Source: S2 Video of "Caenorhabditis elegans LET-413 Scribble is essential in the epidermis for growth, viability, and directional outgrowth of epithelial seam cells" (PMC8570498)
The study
The authors use auxin-inducible protein degradation to remove the polarity and junction proteins LET-413 (Scribble) and DLG-1 (Discs large) from larval tissues, and examine the epidermis, including the seam cells, a row of epithelial cells along each side of the body that divide in each larval stage.

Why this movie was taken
It follows seam cells in a living larva after depletion of DLG-1 (strain BOX826; the auxin receptor TIR1 is expressed in the epidermis, and DLG-1 carries a degron). GFP::PH marks the cell membrane and GFP::H2B marks DNA; both are driven by the wrt-2 promoter and shown together in one false-colour intensity scale, brighter meaning more signal. Single panel, no control alongside. Each frame is a maximum intensity projection; 15 frames, 10 min apart, from 7 h 00 to 9 h 20 post hatching (printed clock). The caption gives left as anterior and top as ventral. No scale bar is visible.

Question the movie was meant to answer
When DLG-1 is depleted, how do the shape, membrane activity and neighbour contacts of the seam cells behave over this period?

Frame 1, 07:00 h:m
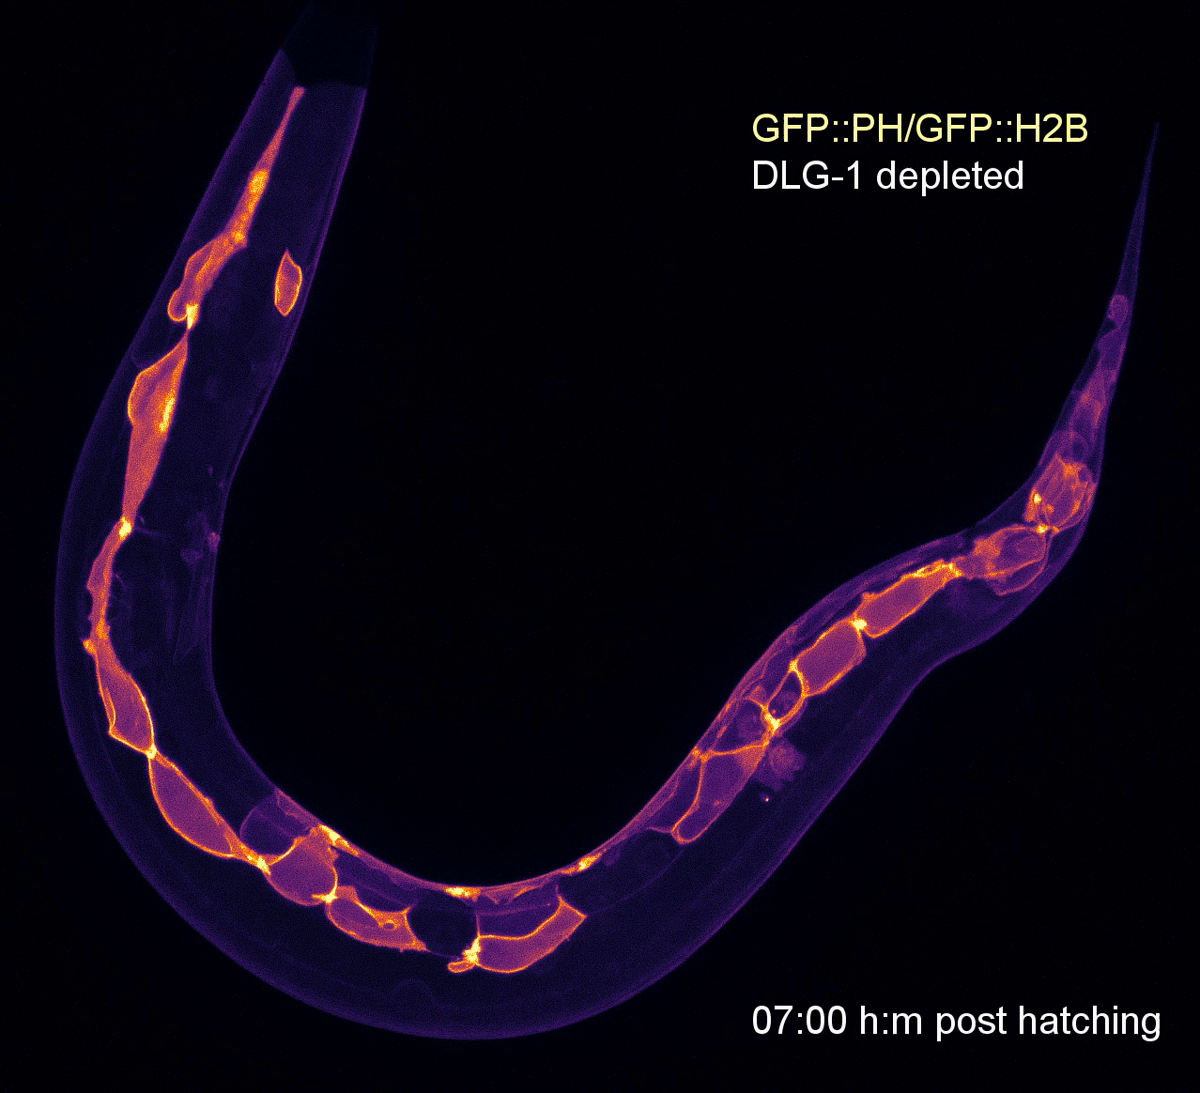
The seam cells form a single row of epithelial cells along each flank, embedded in the hyp7 syncytium. In normal L1 larvae, they divide along the body axis; most anterior daughters then fuse with hyp7, while the posterior daughters stay seam, elongate and reach toward one another to restore the row. That requires cells to remodel their edges while apical junctions keep the epithelium sealed. DLG-1 works with AJM-1 in the junctional region basal to the cadherin–catenin complex, so depleting it asks whether seam cells can still hold their shape, control their membranes and keep or rebuild contacts.

At 7 h the row is uneven and partly discontinuous. GFP::PH outlines long, tapered cells anteriorly and shorter, blockier ones posteriorly. Many neighbours meet only at narrow points, where signal is brightest, probably because membranes pile up or overlap in projection. At mid-body a wide gap separates two seam cells, and a dark rounded space lies between two others; faint membrane outlines still border both. Some borders carry small protrusions. Dimmer cells along the ventral, concave side are probably P-lineage cells. GFP::H2B does not resolve clear nuclei in the bright seam cells, so division stage is uncertain. A gap alone is not abnormal at this age: in the paper's companion movie of an undepleted larva at 7 h, two seam cells are also still apart. What matters is whether these gaps close.

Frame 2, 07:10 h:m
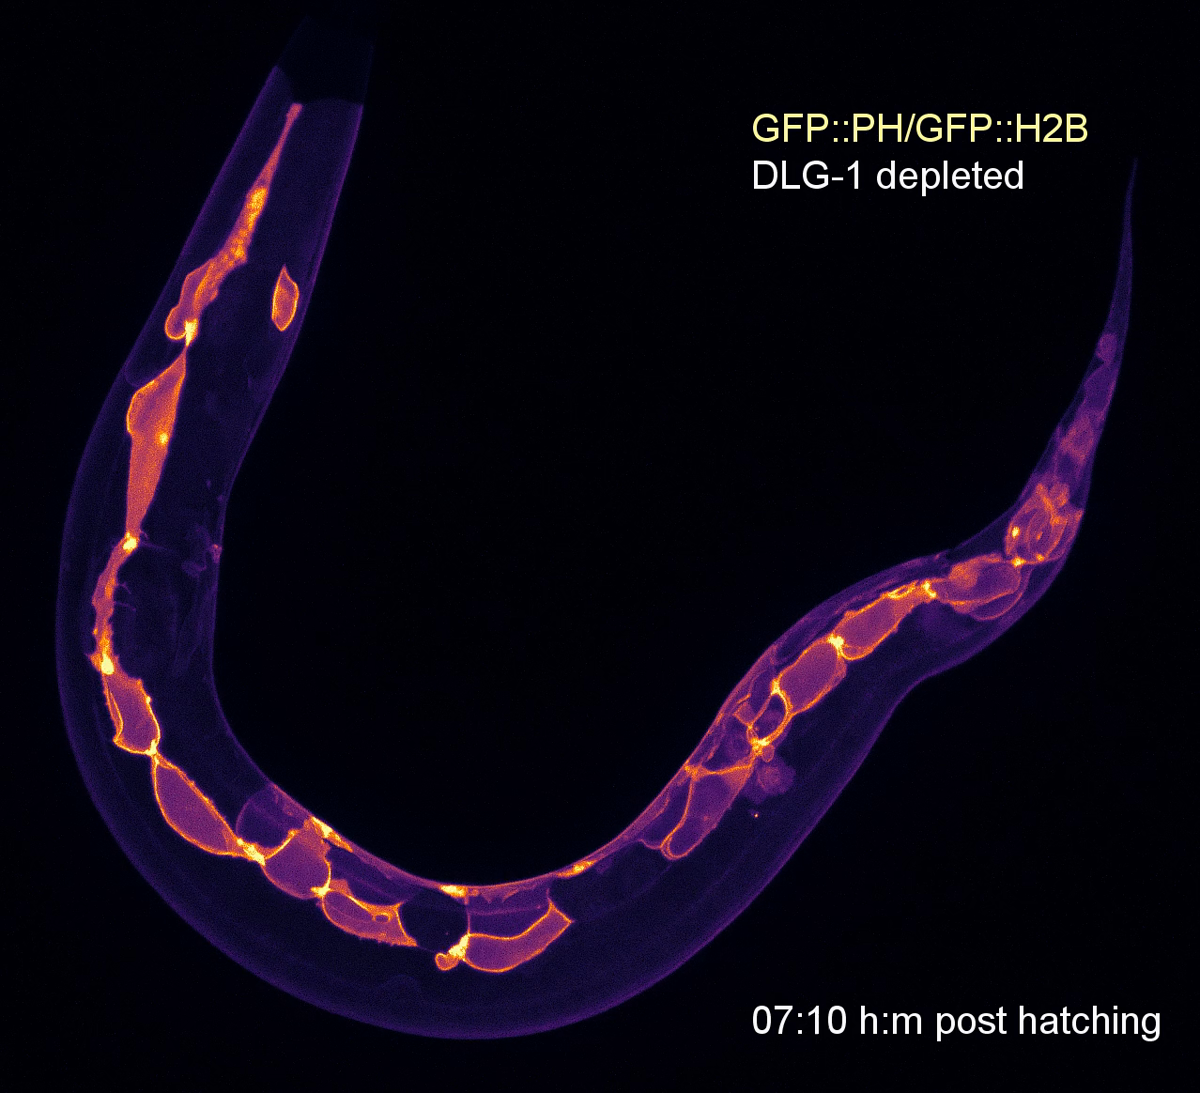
The seam cells keep their arrangement over these 10 minutes, but their membranes are active. The body shifts slightly, so only changes relative to neighbours count. Where a thin, ragged cell meets a blockier one in the anterior half of the row, their tapered overlap becomes a compact, intensely GFP::PH-labelled contact, and the posterior partner looks shorter and squarer. Fine projections still extend from the thin cell, and short spikes line the dorsal edges of some mid-body cells.

Small rounded lobes also remodel: the one beside the mid-body contact becomes rounder, and a new one appears next to the bright posterior contact. Probably the cortical actin is pushing out or retracting membrane locally; a bleb or the tip of an underlying protrusion would look alike in projection.

The wide mid-body gap and the dark rounded space persist, and no neighbours visibly separate. Contacts therefore survive for now, but without a control, this activity could be normal post-division reaching rather than a consequence of losing DLG-1.

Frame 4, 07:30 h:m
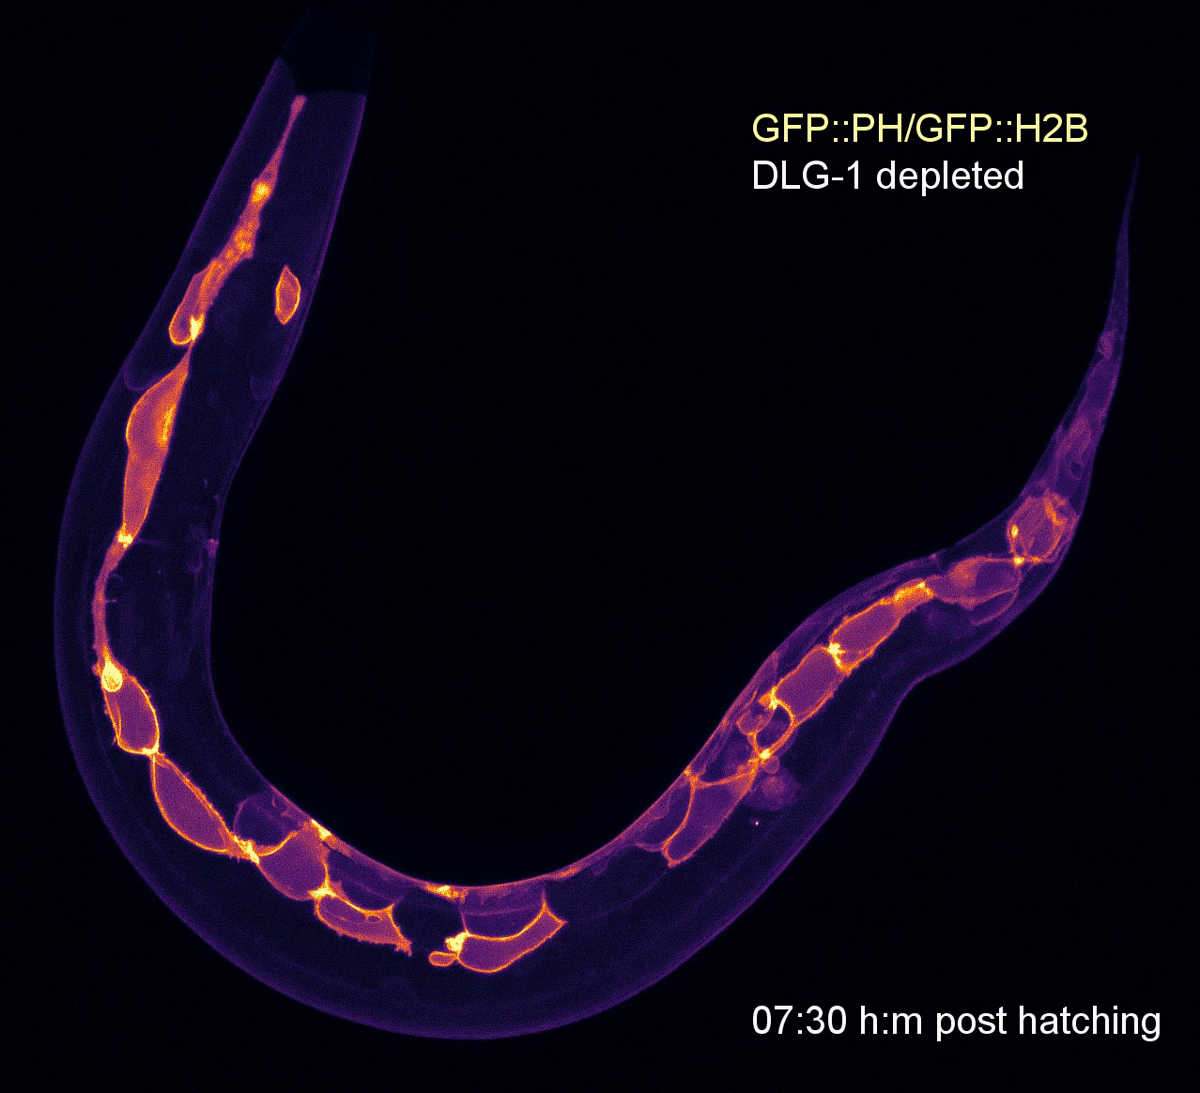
Seam cells keep their neighbours but continue to reshape their ends, most strongly where the thin anterior cell meets its blockier posterior partner. There, the compact contact grows into a rounded, intensely GFP::PH-labelled bulb over the partner's anterior end, while the thin cell's shaft becomes narrower and smoother, with fewer side projections. Probably membrane and cytoplasm are collecting at the tip, but a fold in the partner or stacked membranes would look similar in projection.

At mid-body, the lobe facing the dark space flattens and lengthens toward the anterior neighbour, whose facing edge bears spikes. The lobe now looks more like a protrusion than a simple bleb; the separation is about a third less than at 7:00, yet the two do not meet. The wide gap behind also stays open, with no clear advance from either side. Cells are thus still motile at their edges, but protrusion has not yet yielded new contact. In the companion undepleted larva, two seam cells a comparable fraction of a cell width apart join within about 15 minutes, so closure here is probably already slow, although that is one pair in one animal.

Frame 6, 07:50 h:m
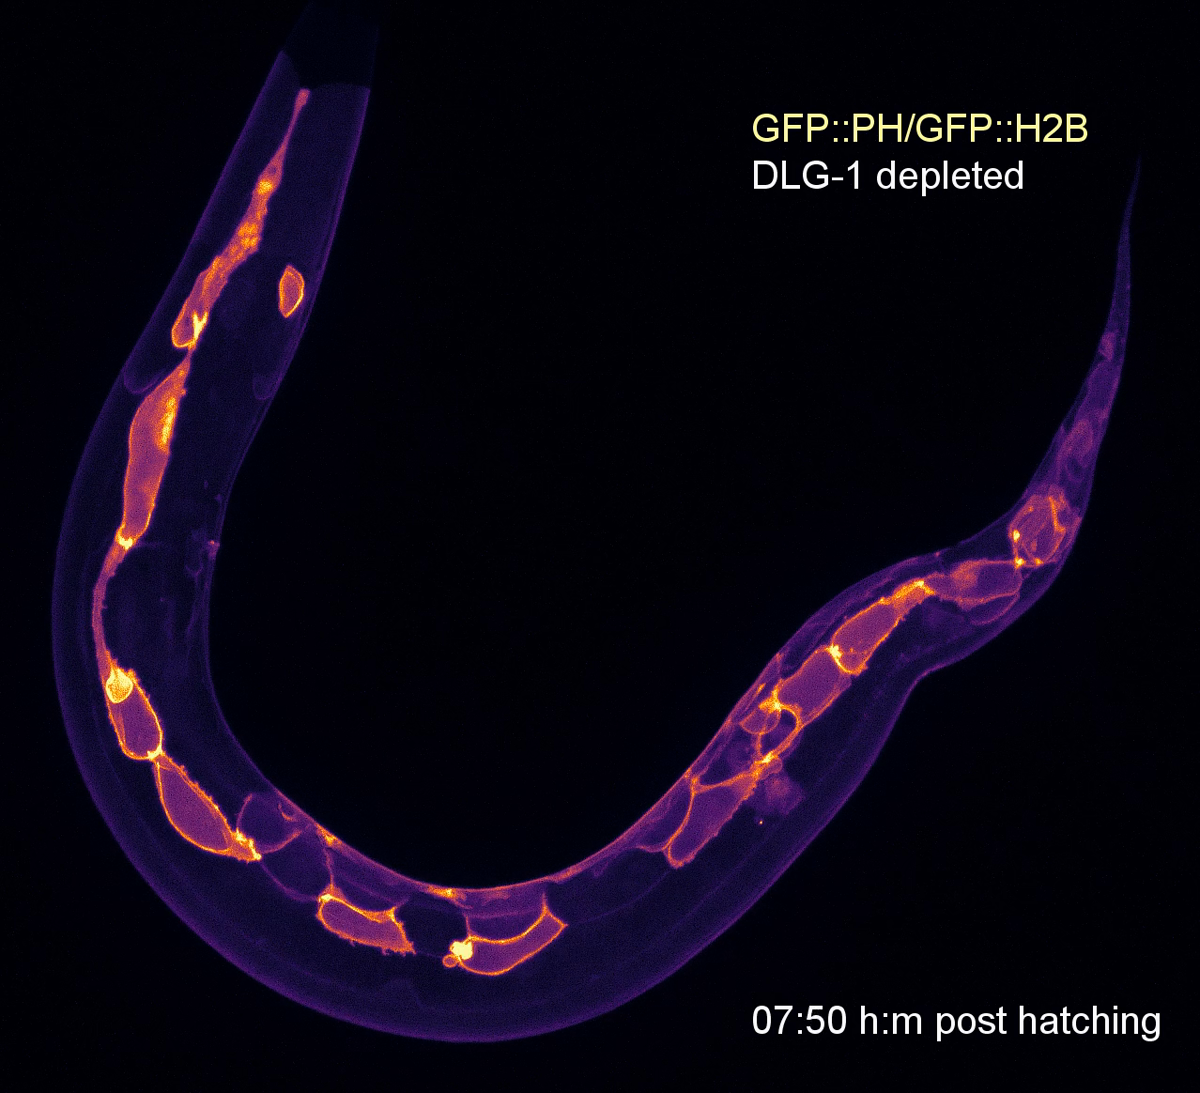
A seam-row cell has probably just fused with hyp7. The plump cell between the lens-shaped cell and the spiky mid-body cell is still strongly labelled at 7:40. By 7:50 its interior has dropped to less than half, near hyp7 level, and its bright ventral end dims, leaving only a faint outline. Both neighbours keep their signal, which argues against bleaching. The adjacent hyp7 brightens by nearly a fifth in the same 10 minutes while more posterior hyp7 does not, as expected if a fusion pore lets GFP spread from the cell into the syncytium. Lysis is less likely, as no debris or collapse appears. The cell's reach to the ventral edge also fits an anterior daughter: in normal L1 larvae these inherit a ventral projection, move in between the retreating P cells and then fuse (PMC7181193). They also switch off wrt-2, but that alone should not empty a cell within 10 minutes.

This suggests that the earlier dark rounded space and wide gap, which carry similar faint outlines, are also probably sites of fused anterior daughters rather than cells pulled apart. Fusion thus seems to proceed despite DLG-1 depletion, and it leaves another gap that the remaining cells must bridge.

The mid-body lobe shortened and rounded up instead of advancing, so its gap is again as wide as at 7:00. The anterior bulb persists over its partner.

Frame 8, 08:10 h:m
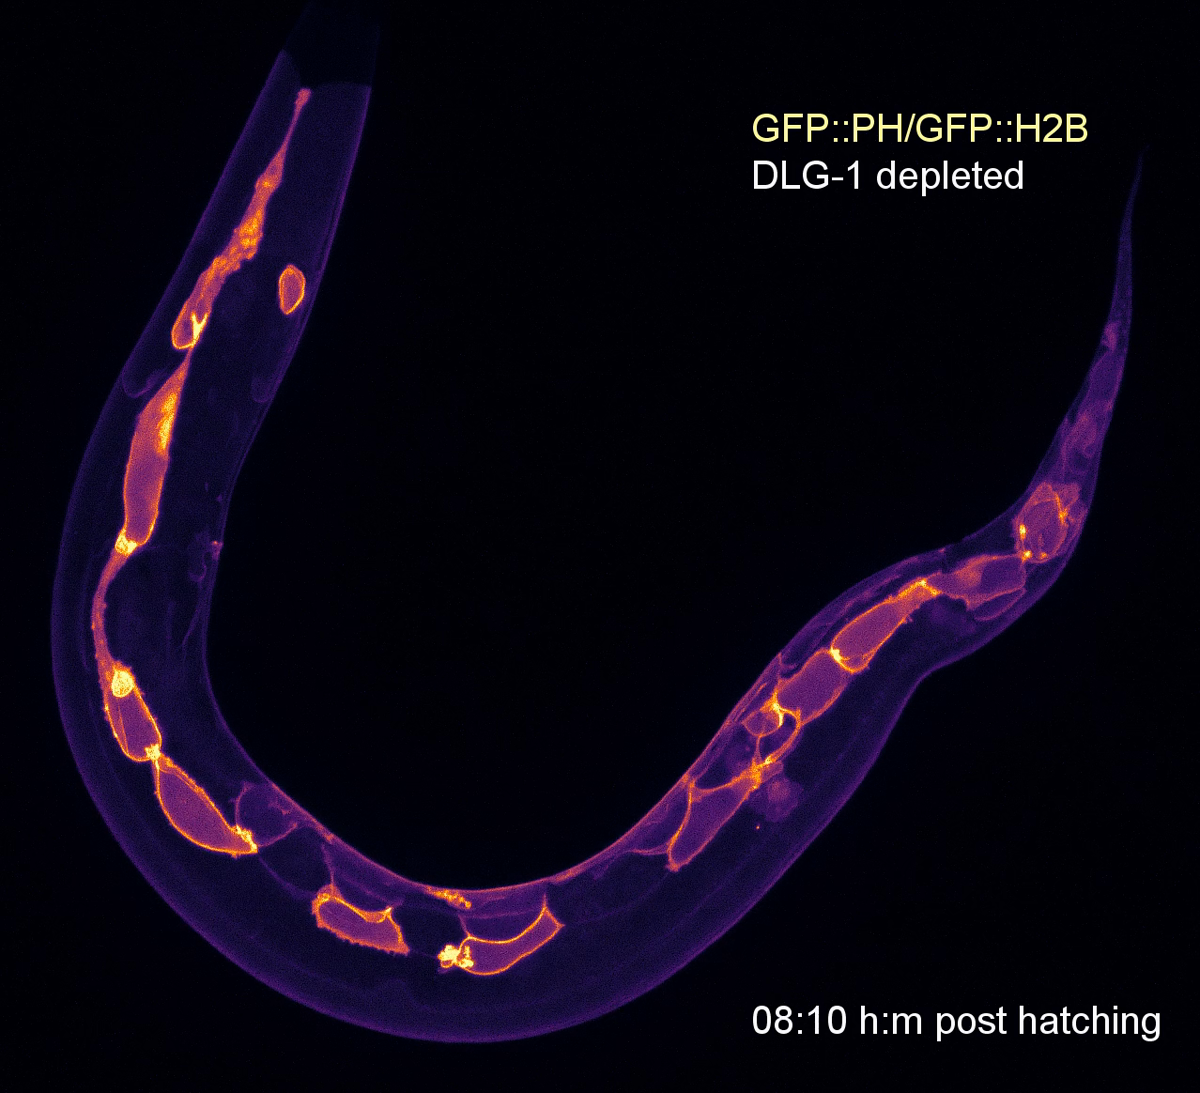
The seam cells left beside the newly fused cell respond with more membrane activity at their free edges, but they have not bridged the gap. The spiky mid-body cell now carries short projections along its dorsal edge and around its anterior face, which becomes blunter and more ragged where it borders the faded cell. Probably actin-driven protrusions are probing space that the fused neighbour no longer holds as a separate cell; retraction fibres could look similar.

The faded cell stays near hyp7 level for 20 minutes and its outline weakens further, supporting fusion over a passing focus change.

Behind the older gap, the hollow lobe and adjacent bright contact break up into several small lobes by 8:00, then pack into a bright, irregular cluster at 8:10. Repeated blebbing or ruffling could pile up membrane this way, without net advance: the gap is about as wide as at 7:00. Anteriorly, the bulb compacts and the next contact becomes a ragged knot, yet both neighbour pairs stay joined. In the companion undepleted larva, reaching tips are smoother and join end to end within about 15 minutes, so this lobed, unproductive front may reflect DLG-1 loss, though one pair is a thin comparison.

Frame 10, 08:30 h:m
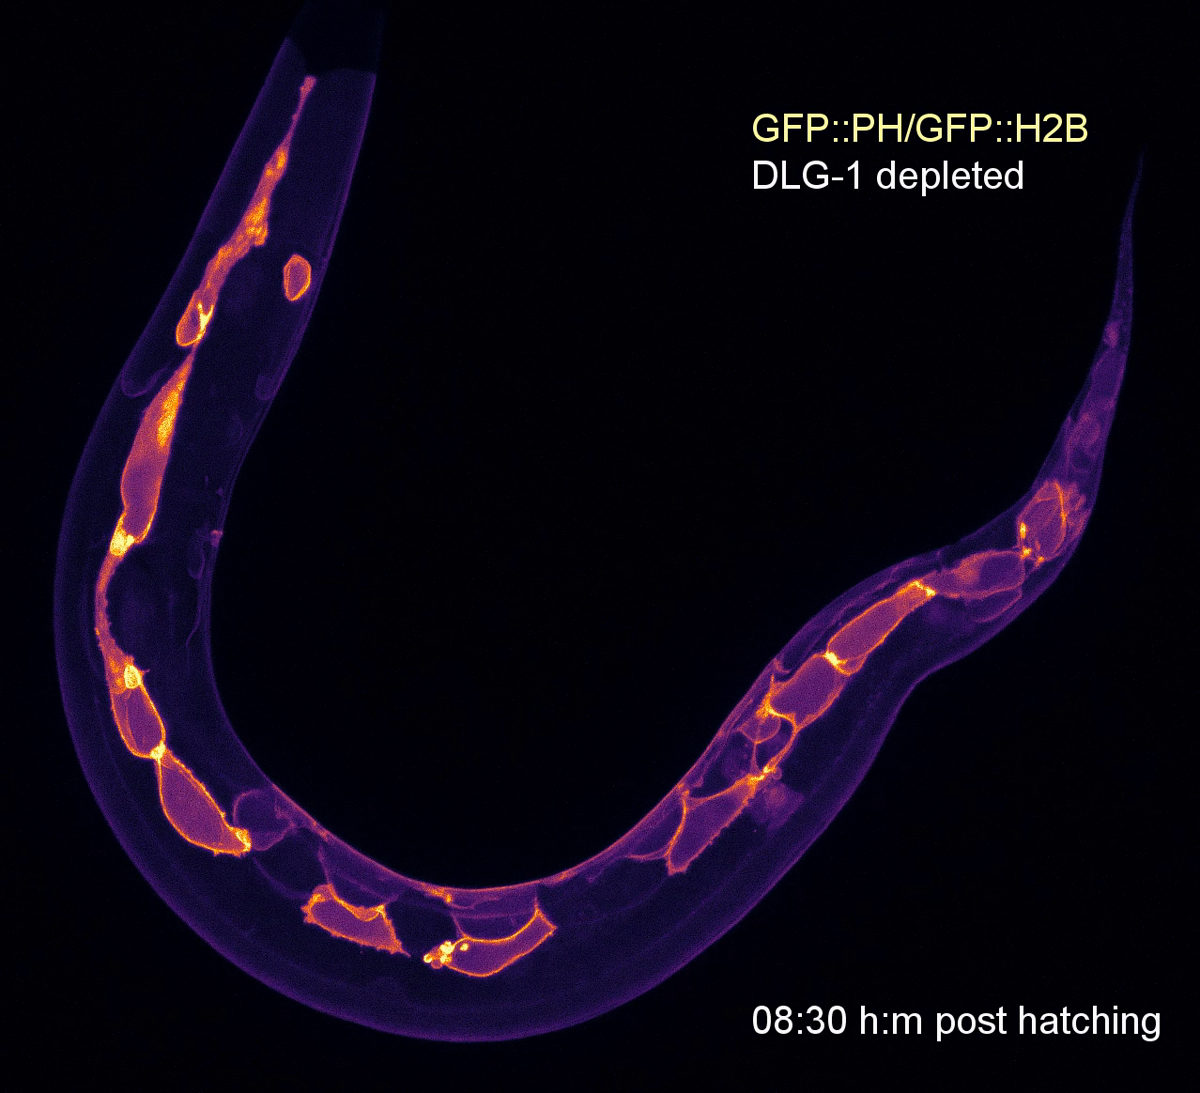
The seam cell behind the older mid-body gap now extends toward its anterior neighbour. Its packed GFP::PH cluster loosens into a chain of small lobes running forward, while the spiky cell draws its posterior corner into a fine pointed tip. The separation roughly halves over 20 minutes, mostly through the lobed front, but a dark gap remains. Because the same front came almost as close at 7:20–7:30 and then withdrew, this may be another round of extension rather than steady closure. Probably actin-driven protrusion carries both edges, with blebbing or ruffling making the lobes.

Across the newly fused site the gap does not narrow. The spiky cell's anterior face bears longer projections, but the lens-shaped neighbour's end stays compact.

Farther forward, the rounded bulb shrinks while the thin cell's end broadens into a ruffled sheet beside it. Membrane is probably being redistributed along that overlap, and the pair stays joined. Directed reaching thus persists despite DLG-1 depletion, but it is slower and more lobed than in the undepleted companion larva, where a comparable gap closed within about 15 minutes.

